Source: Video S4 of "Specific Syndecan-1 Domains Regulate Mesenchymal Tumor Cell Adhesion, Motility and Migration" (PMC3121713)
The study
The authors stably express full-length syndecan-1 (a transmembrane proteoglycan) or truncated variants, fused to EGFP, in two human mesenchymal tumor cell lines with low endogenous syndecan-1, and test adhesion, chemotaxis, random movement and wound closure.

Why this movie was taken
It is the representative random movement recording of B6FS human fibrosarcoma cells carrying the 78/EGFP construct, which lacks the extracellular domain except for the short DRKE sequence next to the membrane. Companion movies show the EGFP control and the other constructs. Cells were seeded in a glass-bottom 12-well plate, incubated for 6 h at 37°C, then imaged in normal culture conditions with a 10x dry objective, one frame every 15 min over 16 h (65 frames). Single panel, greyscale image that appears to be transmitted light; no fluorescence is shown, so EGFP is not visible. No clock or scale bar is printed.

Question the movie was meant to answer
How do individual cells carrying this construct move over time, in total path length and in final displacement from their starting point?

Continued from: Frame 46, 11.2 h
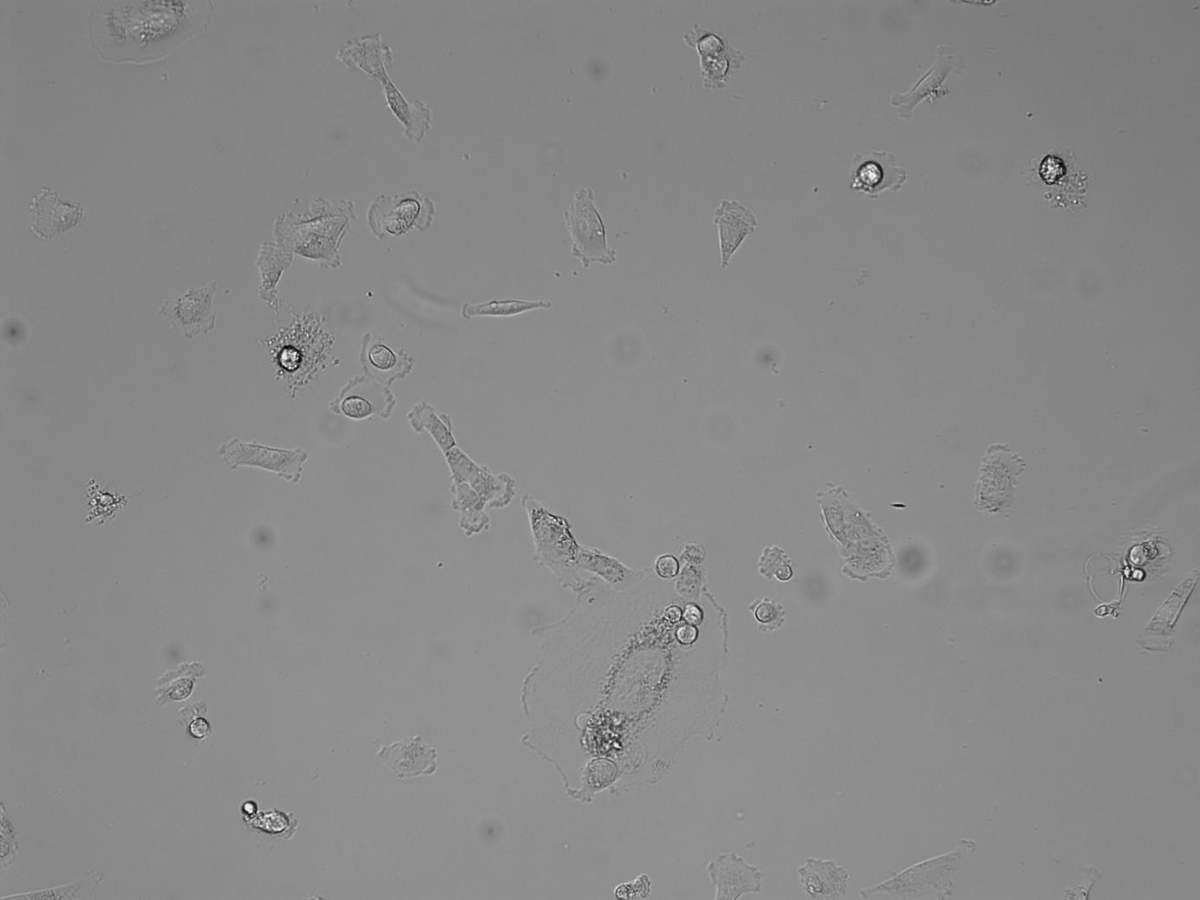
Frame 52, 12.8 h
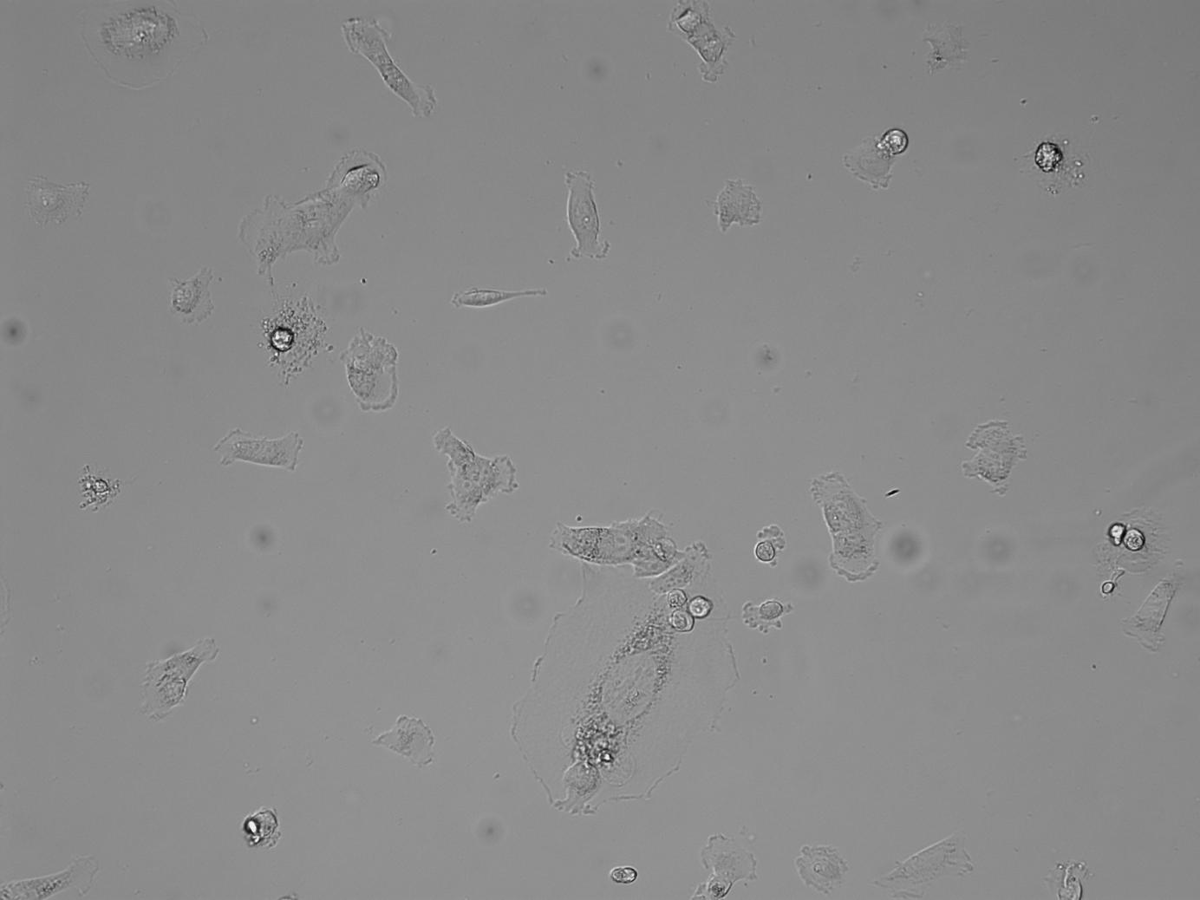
Cells that meet now stay together and overlap, so movement draws them into clusters instead of dispersing them. Above the giant cell, the smooth body slides along its margin to the round cell, which flattens by 12.2 h. The granular partner follows, swinging from oblique to horizontal, and by 12.8 h the cells form a crowded row. Protrusion with cell contact probably drives this, perhaps guided by the giant's edge.

The forked cell or pair keeps its long extension until 12.5 h, then withdraws it within one interval. This is probably adhesion failure under contraction, and the main body barely moves. The wedge-shaped cell loses its taper for an even fringe after only slight travel.

The two cells beside the fragmented one converge and overlap by 12.5 h, and the lower-left pair rejoins as a spread sheet; fusion is not shown. The giant's right margin re-expands around a still centre. At the right edge, the blister is an empty envelope at 11.2 h that crumples into a thin strand ending in a small bead, as expected after membrane rupture, which supports death for that member. Two spheres and a faint sheet remain beside it.

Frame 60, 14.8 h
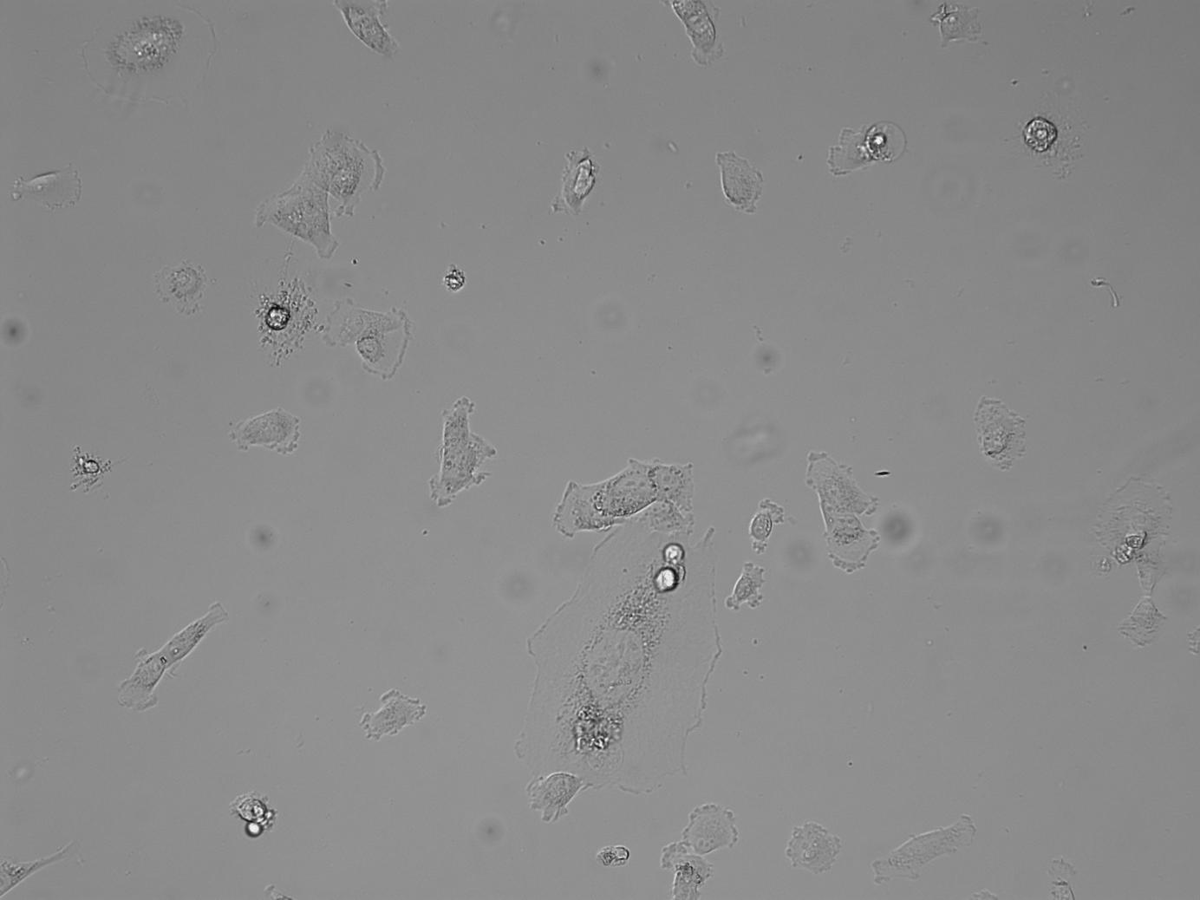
Cells keep cycling between spread and rounded states, so shape changes exceed net travel. The upper central spread cell draws in at 13.0 h and is a smooth sphere from 13.2 to 14.0 h. At 14.2 h it is cleft into two lobes, which are respreading at 14.5 h, but only one oval body is clear at 14.8 h. The cleft favours mitosis, so overlapping daughters or failed cytokinesis are likelier than simple readhesion.

Two cells probably die. The tapered spindle below it keeps its shape to 14.0 h, then is a small blebbed body by 14.2 h. In the upper-right pair, the round member, refractile for hours, turns at 13.5 h into a thin-walled balloon around a bright core, as in swelling with loss of membrane integrity, while its spread neighbour keeps a live fringe.

Above the giant, the row bends and its smooth tapered member opens into a ruffled sheet, forming an arc over the giant's tip. The giant's centre barely moves beyond field drift; its right margin becomes jagged and concave, while the cell at its lower end slides outward. The broad sheet to its right shows two end-to-end bodies from 14.0 h, so it holds two cells.

The lower-left pair lengthens with a waist between two bodies, supporting contact without fusion. The upper-left cluster likewise resolves into two broad neighbours.

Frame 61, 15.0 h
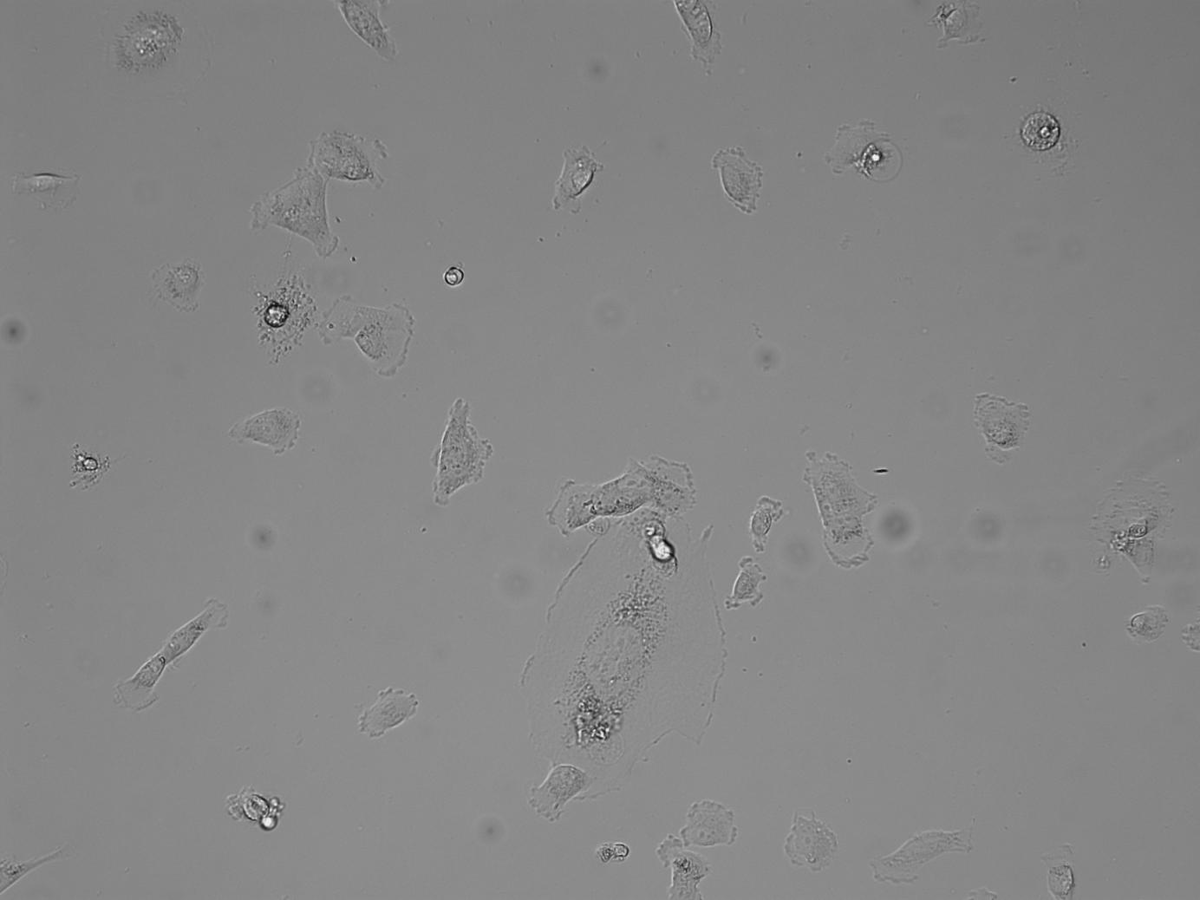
The main event over these 15 minutes is adhesion release between neighbours. Near the right edge, the thin strand joining the faint sheet to the cell below it is gone; the lower cell is now a compact oval and the sheet ends in a short point. Contraction probably overcame the strand's attachment, though whether it was a retraction fibre or a late division bridge is unclear. The upper-left neighbours also part further as the upper one withdraws its lower margin.

The giant cell draws in its bottom margin while its lower-right flank pushes outward, and its centre barely moves. The two spheres near its tip slide up toward the arc, probably carried passively. The forked cell or pair smooths into one tapered outline in place.

The small body from the collapsed spindle changes from knobbly to smooth and round, and the large upper-right sphere looks swollen and paler. Both fit late death with membrane leakage, but simple rounding of the small one is not excluded.

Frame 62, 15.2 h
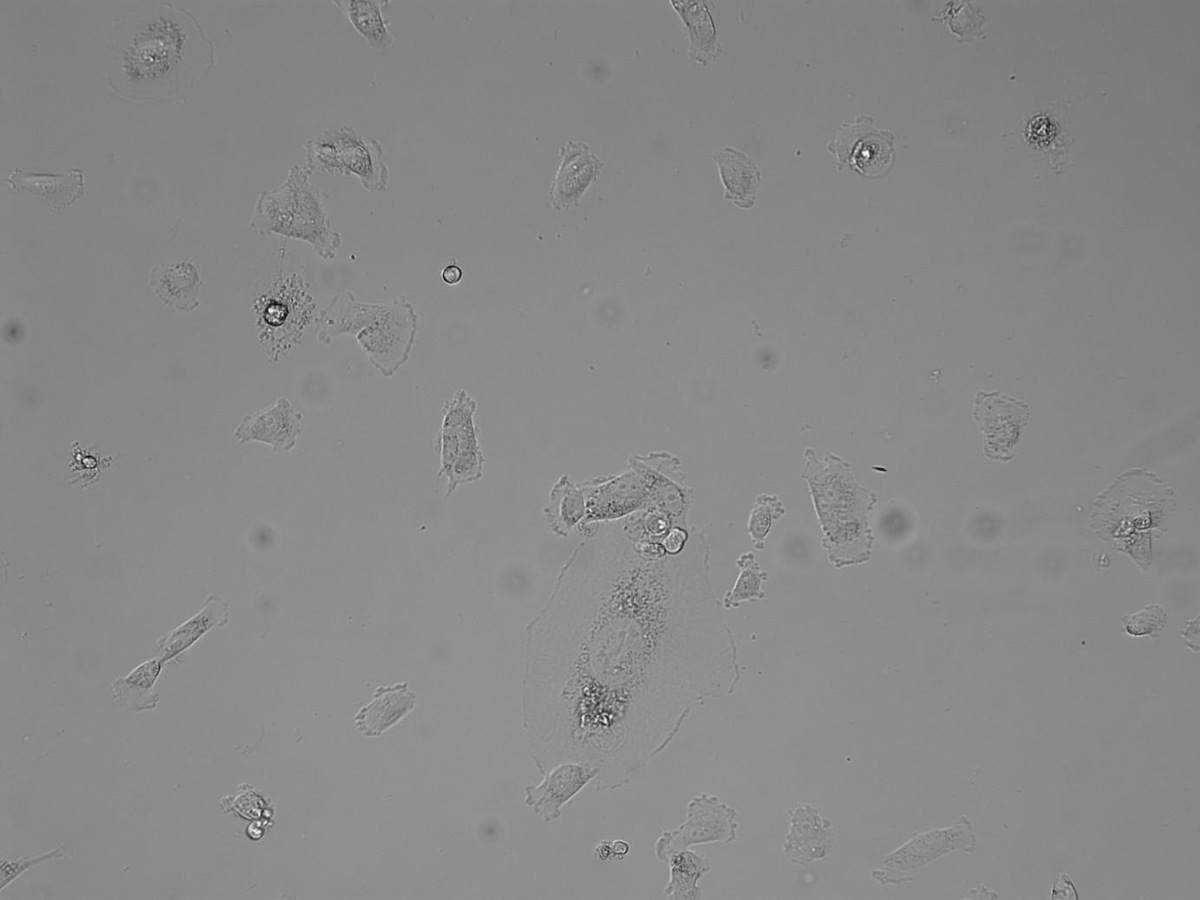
One cell has finished dying while its attached neighbours keep reshaping in place. The swollen sphere at upper right has lost its smooth, pale outline and is now a smaller, dense, granular remnant. It is the cell that rounded and blebbed at 2.8 h and never respread, so this is probably the late membrane rupture of a cell that stopped migrating more than 12 h ago; its track should have ended then. The small body from the collapsed spindle stays round and smooth, so its fate is still open.

The arc over the giant cell's tip now shows sharper boundaries between its members, as the leftmost narrows at its contact and fans outward, so they remain separate cells. Beneath them, the bright body loses its refractility and shows about three round bodies nearer the arc. Three round cells were already lying here at 14.2 h, so they have shifted and settled back toward the focal plane and no division is needed.

The giant advances its right flank and withdraws the lower-right corner around a nearly still centre. The cell at its lower end stretches obliquely away from it, and the forked outline widens with an internal line, favouring a pair.

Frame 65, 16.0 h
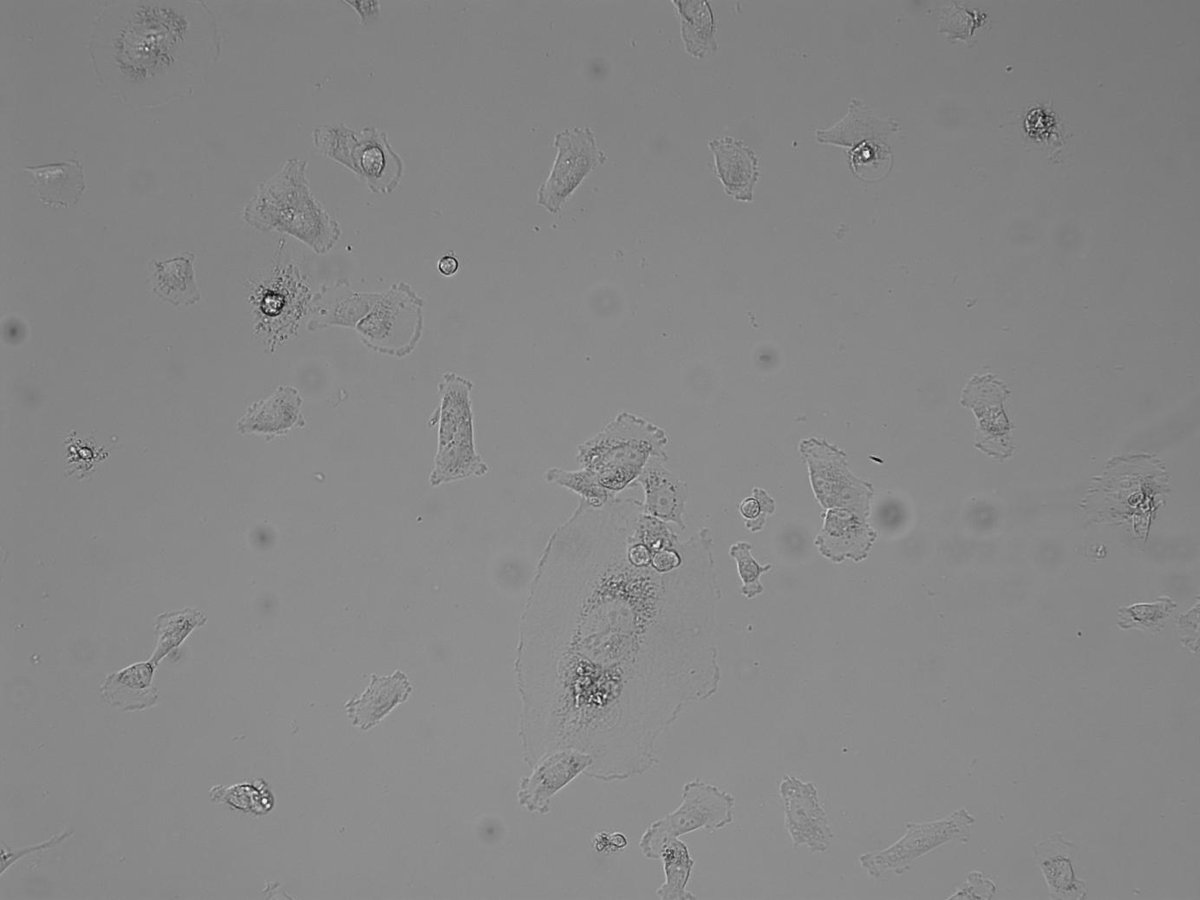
The cells finish as they have behaved through most of the movie: edges and contacts remodel faster than bodies travel. Over the giant cell the arc breaks up. Its granular member throws out a broad upper lamella by 15.5 h and shifts upward beyond field drift, the left cell narrows to a taper, and the right one slides down toward the small round cells, so separate fronts probably pull the members apart.

The broad sheet to the giant's right again shows an internal boundary between two end-to-end bodies. The same boundary was clear at 14.0–14.8 h and had blurred by 15.2 h, and two cells joined outlines here at 7.5 h, so overlapping cells sliding apart is much likelier than division. The forked outline likewise shows two compartments, strengthening the pair reading. A small cell between giant and sheet rounds its body but keeps lobed lamellae, so it remains attached.

At upper right, the spread cell beside the ballooned one turns its even fringe into a one-sided fan pointing away from that remnant, another new but untested front. The giant's lower-right flank fills out by 15.5 h, then retracts and partly re-expands around a nearly still centre. Even a long path here may therefore give modest displacement.

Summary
Fibrosarcoma cells move by pushing out actin-driven lamellipodia, gripping the substrate and releasing a contractile rear. Here these steps were active but seldom coordinated for long. At 0 h most cells were rounded with fringes, and until about 3.5 h loose cells were carried up and left, probably by a current in the medium. From 0.5 to 2.8 h some cells gained fronts, but many collapsed back. Divisions, the clearest with a visible furrow at 1.0 h, followed around 1.2, 4.0, 4.8, 5.0, 5.2 and 7.8 h; a cleft cell at 14.2 h may have failed to divide. Several cells probably died: one blebbed at 2.8 h and ruptured at 15.2 h, two fragmented around 8 h, and two ballooned, at about 10 and 13.5 h. By 11.2 h most cells were flattened, yet fronts still came and went. The giant cell did migrate: its nucleus moved about two nuclear lengths by 9.8 h, fastest from 2.8 to 4.2 h, then stayed nearly still while its rim kept changing. After 11 h neighbours met, overlapped and re-separated, forming a row and then an arc above the giant by 14.8 h. Contractility and adhesion are inferred from shape.

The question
Largely answered for cells that can be followed. Fixed debris shows the field drifting by several small-cell diameters over 16 h, so raw tracks overstate displacement. After drift correction, 12 outlines followed from start to end finished a median of about 0.6 cell length from their origin (range 0.2 to 1.3). Their path, sampled hourly, was roughly two to three times that displacement. Some of these outlines include touching cells or outline changes, so the values are approximate. The two best travellers are very flat cells: the giant, and the cell near the upper left, which moved more than its own tracked length, mostly after 7 h. The granular cell above the giant went about a cell length out and back, ending close to its start: long path, small displacement. The fast V-pair member (0.8–2.5 h) was probably drifting and should not count. Any effect of 78/EGFP needs the same measurement in the control movie.

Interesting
1. The giant cell may take up dead cells. A loose clump beside it at 0 h overlay its lamella by about 1.2 h and lay against the nuclear region from 4.2 h. Its spheres gave way to dark granules by 11.2 h, which then moved back and forth with the nucleus to 16.0 h. That favours engulfment or firm attachment over debris resting on top. Moderate confidence; confocal stacks with membrane, DNA and lysosome dyes would tell.

2. Firm spreading came late. Many cells were still rounded 6 h after plating, but most were flat by 17 h after plating (11.2 h). Companion movie S1 also starts with mostly rounded cells and has many spread ones by 11 h, so slow spreading may not be specific to this construct. Losing the heparan sulfate-bearing ectodomain could still delay adhesion. Spreading and paxillin staining on fibronectin, against EGFP and full-length cells, would test it.

3. Cells lingered along the giant's edge and each other instead of dispersing, notably from 11.2 to 16.0 h. Two other cells shared one outline from 7.5 h and showed a boundary again at 14.0 h, so overlap can hide a cell for hours and corrupt tracks. Weak contact repulsion, cadherin adhesion or edge guidance could explain the clustering. Moderate confidence in the pattern, low in the mechanism. Sparse-density collision assays with N-cadherin blocking would separate them.

